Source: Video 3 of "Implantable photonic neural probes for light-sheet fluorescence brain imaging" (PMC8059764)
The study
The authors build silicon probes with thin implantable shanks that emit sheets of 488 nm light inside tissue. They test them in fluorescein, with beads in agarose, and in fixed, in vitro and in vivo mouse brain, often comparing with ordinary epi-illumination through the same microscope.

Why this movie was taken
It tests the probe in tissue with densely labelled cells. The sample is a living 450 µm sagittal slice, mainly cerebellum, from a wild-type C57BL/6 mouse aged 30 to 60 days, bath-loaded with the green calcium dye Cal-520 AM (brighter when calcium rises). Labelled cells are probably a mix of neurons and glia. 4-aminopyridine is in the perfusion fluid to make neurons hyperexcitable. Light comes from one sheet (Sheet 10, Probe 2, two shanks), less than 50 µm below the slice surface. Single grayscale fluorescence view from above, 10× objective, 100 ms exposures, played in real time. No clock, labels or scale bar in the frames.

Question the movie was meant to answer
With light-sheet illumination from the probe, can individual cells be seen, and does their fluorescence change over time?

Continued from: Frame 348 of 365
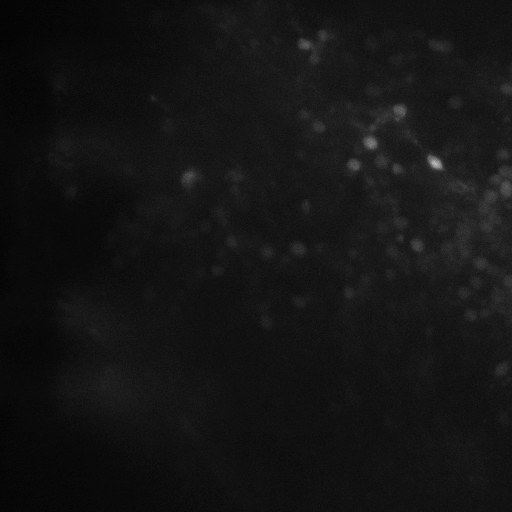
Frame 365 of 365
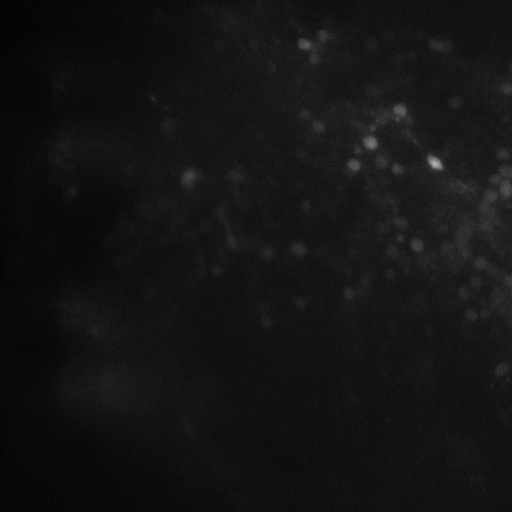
The small oval soma in the sparser tissue is clearing the calcium it took in, but only partly: about 60% of its rise remains when the recording stops, while its neighbours hold steady. This is its first visible event, so it has no earlier cycles to compare. At about 35.1 s, a small soma above the strand of the spindle-shaped cell rises within about 0.1 s, dips and rises again about 0.9 s later, as two bursts close together would do. A soma in the tissue beyond the round neighbours rises at about 35.6 s, and the small soma tucked among those neighbours follows from about 36 s. In the last few frames, a thin strand leading to a dim soma closer to the shanks lights up. It is one end of the recurring elongated profile, taking up calcium again. It may be a dendrite or another cell, and a connection to that soma is not established. The recording stops before most of these decay.

Individual cells are therefore resolved, and some change independently through about 36 s. Local, recurring calcium entry and clearance fits hyperexcitable neurons under 4-aminopyridine, though glia cannot be excluded without electrical recordings or cell markers. No network-wide wave appears. The spindle-shaped cell stays bright without a clear transient, so heavy loading, sheet position or sustained high calcium remain possible.

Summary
Neurons and glia keep cytosolic calcium low with pumps and exchangers. Spikes open voltage-gated calcium channels, and 4-aminopyridine should increase that entry by blocking potassium channels that normally shorten spikes and limit firing. Cal-520 reports the result in each loaded cell.

Dozens of somata are resolved from the start, and calcium activity is under way from the first frames: several cells are already clearing calcium, and one soma appears at frame 2. At 1.1 s, a small soma rises within a frame and takes about 1.1 s to lose half its signal; it fires again at 7.9 and 23.3 s. Counting only changes that stand apart from the field-wide flicker, about 300 rises occur at about 110 sites, some probably parts of the same cell. The larger ones mostly start within 0.1 to 0.2 s and decay over seconds. Five cells near the spindle-shaped cell rise together at 11.5 s, and three others at 15.1 s. The cluster-edge soma rises at 3.6, 17.4, 20.3, 22.6, 27.1 and 31.9 s. Many somata stay steady through 36 s, without a network-wide wave.

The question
The movie clearly shows that individual cells can be seen and that many change fluorescence over time. The changes occur while neighbours hold steady, and sharp rises far outnumber sharp falls (139 against 2), which flicker, drift or a moving sheet would not produce. Frames 11 to 12 show a very clear onset.

The biological cause is only partly answered. Fast onsets and recovery fit neuronal bursts; in cultured neurons, strong calcium transients come mainly from spikes on plateau depolarizations rather than single spikes (PMC11452489). Yet a related dye loaded in this way favours glia (PMC11727817), there are no electrical recordings or cell markers, and no period without 4-aminopyridine establishes its effect. This movie alone cannot show how much the sheet helped. A companion movie of the same cells (Video S4), apparently under epi-illumination, also shows them and their transients, with somata standing out less from the tissue around them. Its display scale differs, so the gain cannot be measured exactly.

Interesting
1. Some sites rise together repeatedly. The cluster-edge soma and a faint profile beside it coincide in at least five bursts, and a profile near the tissue edge coincides seven times with one many cell widths away. Pairs coinciding three or more times number 26, against about 3 when event times are shuffled. Both examples recur in Video S4. Nearby pairs may be one cell and its process; distant ones suggest shared input or electrical coupling, which mediates synchronized firing of molecular layer interneurons (PMC7524550). I am confident of the linkage, not of its cause. Paired recording, synaptic and gap-junction blockers and dye filling would separate these.

2. The soma beside the spindle-shaped cell, the elongated profile among its round neighbours and a fainter soma decline together from frame 1 and rise in the same frame at 15.1 s. No other set shows so sharp a common rise after so long a silence, but this is one observed onset. Longer recording would show whether they always fire as a unit.

3. The spindle-shaped cell stays bright, with a strand from one end, and keeps its level relative to the field within about 5%. It is also brightest, by a similar margin over a round neighbour, in Video S4, so its position in the sheet is unlikely to be the main reason. Heavy loading, sustained high calcium or poor health would fit. A ratiometric or lifetime calcium measurement, a viability dye and cell-type staining would help.

